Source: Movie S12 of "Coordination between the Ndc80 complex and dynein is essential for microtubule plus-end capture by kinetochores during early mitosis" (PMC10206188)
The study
The authors ask how kinetochores first attach to spindle microtubules. They deplete or mutate Ndc80, dynein and other kinetochore proteins in cultured human cells, and rebuild microtubule capture in vitro with purified proteins.

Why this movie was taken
It belongs to the cell-free part. Purified human dynein and GFP-tagged Ndc80 "bonsai" complex, in the 9D version that mimics Aurora B phosphorylation of the Hec1 tail, are immobilized on a coverslip. Taxol-stabilized, rhodamine-labelled microtubules are floated in and imaged by TIRF microscopy with 560 nm excitation. The grey signal is the microtubules only; the dynein and Ndc80 on the surface are not visible in this channel. TIRF lights only a thin layer at the glass, so microtubules away from it look faint or blurred. Single small cropped field. Playback is 15 times faster than real; the frame interval is not stated. Scale bar 5 µm according to the caption.

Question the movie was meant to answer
How does a microtubule make its first contact with a surface carrying both proteins, and what does it do afterwards?

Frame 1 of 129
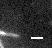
This cell-free system rebuilds a kinetochore's first grip on a microtubule using two purified binders fixed to glass. Dynein walks toward microtubule minus ends, so when it is anchored it should push a captured filament along with its plus end leading. Ndc80 bonsai is a shortened, non-motor complex that binds the microtubule lattice through its Hec1/Nuf2 head and the Hec1 tail. The 9D substitutions add negative charge to that tail, mimicking Aurora B phosphorylation in early mitosis, and are known from other work to weaken binding (reviewed in PMC7054225). Taxol keeps the filaments from growing or shrinking appreciably, so a change in visible length should mean sliding, tilting or leaving the glass. The test is whether a microtubule first touches by its tip or its side, and whether it is then held, laid down or transported.

At the start, most of the surface carries no visible microtubule. One filament reaches in from the field's edge, its inner part bright and its last 5 µm or so a little over half as bright, ending in a free tip. The dimmer stretch keeps an even brightness to its tip and begins at a sharp step, so it is probably a single microtubule lying close to the glass, with a second one overlapping it further in; a filament rising away would fade progressively. Another lies at the neighbouring corner. Neither polarity nor motor activity can be read from one frame.

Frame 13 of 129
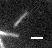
A new microtubule about 8 µm long lands on the surface along its whole length, probably by side contact. One exposure earlier there was only a faint, diffuse haze running in a different direction, which fits a filament tumbling above the glass, though I cannot be sure it is the same one. Each exposure is shown for four or five frames, so the landing happened within a single exposure interval. The filament is brighter at the end nearest the older filament and fades toward the other by somewhat less than half, which suggests a slight tilt. Because the lit layer is so thin, a shaft visible over its full length must already lie nearly flat. An end-on landing looks different: in the paper's companion movie of the same dynein and Ndc80-9D surface, a filament first appears as a compact spot held for three exposures and only then lies down. No such spot is seen here, although a tip contact shorter than one exposure could have been missed. Binding by dynein or Ndc80 cannot yet be separated from a brief visit.

The older filament's tip has shifted little, so dynein shows no clear transport there. Its outer stretch is about as bright as the newly landed microtubule, which supports its being a single filament lying on the glass.

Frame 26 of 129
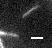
The landed microtubule is now being carried across the surface, probably by anchored dynein. It first swings by about 15° while advancing, then travels mostly lengthwise, both ends moving together away from the older filament. Its trailing end covers about 5 µm in three exposures with length steady at 8.1-8.4 µm, so this is transport of a stable filament rather than growth. If dynein drives it, the leading end should be the plus end, although no polarity mark confirms this.

The end that was brighter at landing is not a fixed pivot: it moves with the rest and is the trailing end. Brightness has evened out along the shaft, so the microtubule probably lies flatter, with several motors able to reach its side. The slightly fainter leading tip may still be lifted and searching for the next binder.

Flow or diffusion remains possible, but the sustained lengthwise motion favours dynein. The older filament's tip barely shifts, showing that not every filament is being transported at this pace. Ndc80-9D is invisible here, so its contribution to the grip is unknown.

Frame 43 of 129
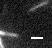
The first captured microtubule stops being transported and stays held at the surface. It first advances nearly another 4 µm, tilting a little further but keeping its length of roughly 8 µm. By about halfway through the interval both ends have halted, and over the following exposures they stay within the measurement scatter. A steady flow should have kept carrying it, and a free filament should have drifted or turned, so stopping in place supports attachment to surface proteins.

What holds it is unclear. Ndc80-9D heads along the side could act as a brake, or some dyneins could be bound without stepping and resist the active ones.

In the last exposure the shaft is somewhat dimmer and its trailing end blurred, so that end may be lifting while other sites keep hold, though this could be brief flicker. The older filament's tip creeps back by only about 0.2 µm, so it shows little transport.

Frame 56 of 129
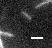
Transport resumes: the first captured microtubule was paused, not permanently held. It stays put for about the first half of the interval, then moves lengthwise again in its earlier direction, its trailing end covering nearly 3 µm as its leading end leaves the field. Whatever held it was reversible, perhaps Ndc80-9D heads letting go or non-stepping dyneins detaching or restarting.

The older filament, which until now had only crept, withdraws its tip by about 2 µm back along its own axis, starting one exposure before the other filament restarts. Its bright inner stretch retreats too, so the filament is probably sliding rather than shortening. Because the two filaments move in roughly opposite directions, uniform flow or stage drift cannot explain both. Anchored dynein can, since each filament's own polarity sets its direction.

A third microtubule, nearly 5 µm long, lands in the last exposure. Its whole length appears at once, with no haze or end spot in the exposure before and no strongly brighter end, and it is nearly as bright as the first microtubule is now. That favours a side-on landing over a tip-first one, although a contact shorter than one exposure would be missed. Whether it is bound or only visiting is not yet clear.

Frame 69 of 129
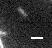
The newly landed third microtubule is now being transported, so it was probably captured rather than just passing. It keeps its length of nearly 5 µm and travels about 2 µm in three exposures, almost all of it along its own axis and always with the same end leading. Random diffusion would not usually give such repeated end-first progress, so anchored dynein is the likelier driver. Its brightness stays close to that of the first microtubule, so it lies within the thin lit layer along its whole length. No phase with one end fixed while the other settles is seen, so tip-first contact is not supported.

The older filament's tip keeps withdrawing along its axis, by about another 2.5 µm at a fairly even pace. The first captured microtubule slides almost out of the field, faster after a slow start, while turning toward the field's edge; its rear end blurs briefly and may be lifting. Three filaments following three different axes further weaken flow as the explanation. None of them is held in place in this interval, but Ndc80-9D's share of the grip remains invisible.

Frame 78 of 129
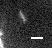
The third microtubule slips backward, probably because part of its grip let go. It first advances another 0.6 µm along its axis, much as before, with a blurred shaft. Both ends move forward, so neither is held as a fixed tether and this gives no support for end-on holding. In the next exposure its centre lies about 2 µm or slightly more behind, displaced back along its former path and to one side, and the shaft has turned by about 15°. The corner filament does not shift, so this is not stage movement.

Anchored dynein drives a given filament in one direction only, so a reversal with a turn is better explained by a partial release in which the microtubule diffuses along and across the surface before being caught again. A second dynein pulling on a differently oriented part is hard to reconcile with the backward step. The filament never leaves the lit layer in the recorded exposures, so some weak contact, possibly through Ndc80-9D or a dynein not stepping, may have kept it near the glass. After the slip the shaft is brighter and sharper, so it probably lies closer to the surface proteins than before. A slight bend at its rear tip is seen only once and may be a fluctuation.

The older filament's tip withdraws another 1.3 µm or so, so transport there continues.

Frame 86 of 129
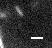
The third microtubule recovers from its backward slip and is again transported in its original direction, probably by anchored dynein that has regained its hold. It slides about 2.7 µm in two exposures, almost purely along its axis and with the same end leading as before the slip. That consistent leading end fits a motor reading the filament's polarity, which the slip did not change. Its heading is about 10° different from before, as expected if it was caught again in a new orientation and then pushed along its own axis. Its length stays near 4.6 µm, which again means carriage rather than growth. The shaft broadens slightly midway, but it stays brighter than before the slip, so the closer contact with the glass is retained.

The older filament's tip has almost left the field, consistent with continued sliding.

A blurred patch appears at the field's edge beyond the third microtubule, probably another filament descending, and a fainter haze shows on the other side of it. The patch's short, diffuse profile could be a steeply tilted end near the glass, but capture is not yet shown.

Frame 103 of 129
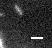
The third microtubule has almost stopped, yet the surface still holds it. It creeps about 0.5 µm along its axis in the same direction as before, mostly in the first half, then stays within the measurement scatter. It covered about 2.7 µm in the previous, shorter interval. Its angle and its length of 4.7-4.9 µm barely change, whereas a loose filament would probably swing or drift away, so it is likely tethered at more than one site. As with the first microtubule, this could be a reversible pause with Ndc80-9D or non-stepping dyneins resisting the active motors. The shaft is as bright as at any time since it landed, so it lies close to the glass, although it looks slightly broad.

The blurred filament at the edge was not steadily captured: its patch nearly vanishes, then a smaller spot reappears close by and persists. That could be a tip now held near the glass, but too little is in view to tell. A haze beside the third microtubule lasts one exposure, probably a filament passing above without binding.

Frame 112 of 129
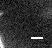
The surface has probably lost its grip on the third microtubule, which vanishes between one exposure and the next after its near-halt and stays gone. Sliding out of view is less likely: at its last heading it needed about 7 µm to clear the field in a single step, whereas its largest forward step was about 1.6 µm. Taxol makes disassembly unlikely, and bleaching should have dimmed the bright corner filament too. The pause therefore probably ended in detachment, unlike the first microtubule's, which ended in renewed transport.

The filament was not fading or swinging away beforehand; it was about as bright as it had ever been, so it lay close to the glass until it was lost. A shaft held by a handful of dyneins and Ndc80-9D heads could still leave abruptly once all happened to let go together. Whether one end lifted first was not caught.

The edge spot persists with little shift, which fits a filament end held near the glass. A faint haze at the opposite edge may be another microtubule passing above, but it is barely over background.

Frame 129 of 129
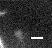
The surface is still sampling new microtubules as the movie ends, but no new capture is shown. A broad, diffuse haze about 4 µm across appears between the corner filament and the field's centre only in the final exposure, after a weaker smear nearby in the one before. This is probably a filament tumbling just above the glass, possibly the same one twice; a tip or side contact with dynein or Ndc80-9D cannot be told from a passing visit. The haze at the opposite edge faded without binding.

The edge filament keeps its short visible end nearly still for most of the interval, then shows about 1 µm more at the end, at a shallower angle. Anchored dynein may have started moving it, or its tip may have settled closer to the glass; one late step cannot decide.

Overall, the movie supports reversible capture, with transport, pauses, a backward slip and probable detachment. Both landings appeared along the whole filament at once, which favours side contact over tip-first contact. Ndc80-9D's share stays unresolved.

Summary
Surface-anchored dynein probably pushes captured taxol-stabilized microtubules lengthwise, with the plus end expected to lead, while Ndc80-9D may add a weak, non-motor grip. Real intervals are not stated, so I give times as frames; the 129 frames hold only 31 distinct exposures, each shown for four or five frames. At frame 1 an older filament reaches in from the edge, near a bright corner filament that persists throughout. A microtubule about 8 µm long lands by frame 13, travels through frame 26, is halted by frame 43, restarts before frame 56 and has almost left by frame 69. The older filament creeps back only about 0.5 µm until frame 43, then slides away along its axis and is nearly gone by frame 86. A third microtubule, nearly 5 µm long, lands at frame 56. It is carried, slips back and turns at frame 78, is carried again in its original direction, nearly stops by frame 103 and is gone by frame 108, probably by detaching. Constant lengths and differing directions favour dynein over growth or uniform flow. Capture here is reversible, with no new capture shown by frame 129.

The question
First contact is probably side-on. Both new microtubules appear along their whole length in one exposure (frames 13 and 56), so they already lie nearly flat, and neither is held by one end while the rest settles. In the companion movie of the same surface (S13), an end-on landing looks different: a compact spot held for three exposures before the filament lies down. A tip contact shorter than one exposure could still have been missed. Afterwards, the first microtubule flattened slightly and was transported (frame 26), paused (frame 43) and moved again (frames 56-69). The third was transported, slipped back, was transported again, almost stopped (frame 103) and was lost. Polarity and the surface proteins are not visible, so Ndc80-9D's role cannot be assigned from this movie alone.

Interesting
1. Transport pauses and can restart (frames 26-56). Ndc80-9D may act as a brake, or some dyneins may be bound without stepping. I am confident in the pause but not its cause. The companion gliding fields fit a brake: after five exposures, 46% of the bright filament area is still occupied on dynein alone (S9), 74% with Ndc80-9D (S11) and 87% with wild-type Ndc80 (S10). These are single fields of different filament density, so dynein amount or activity could also differ. Pause frequency should be counted at matched dynein and varied Ndc80 density.

2. The third microtubule moves backward by about 2 µm and turns in one exposure (frame 78), then resumes its original direction. A single motor type should not reverse, so this is probably a partial release with brief diffusion near the glass. The reversal is secure; that Ndc80-9D kept it from escaping is a guess. Slips could be counted on dynein alone and with Ndc80-9D at a faster frame rate.

3. The older filament's sliding speeds up just after frame 43, one exposure before the first microtubule restarts. This could be coincidence or a shared change such as nucleotide supply; two filaments cannot decide. Many filaments should be scored for synchronized restarts, with ATP controlled.

4. The shorter third microtubule is lost while about as bright as ever, whereas the 8 µm one survives its pause. Longer filaments may span more binding sites and so resist complete release. With two filaments this is only a guess; dwell time could be measured against length, with polarity-marked microtubules and GFP imaging to count Ndc80 beneath each shaft.

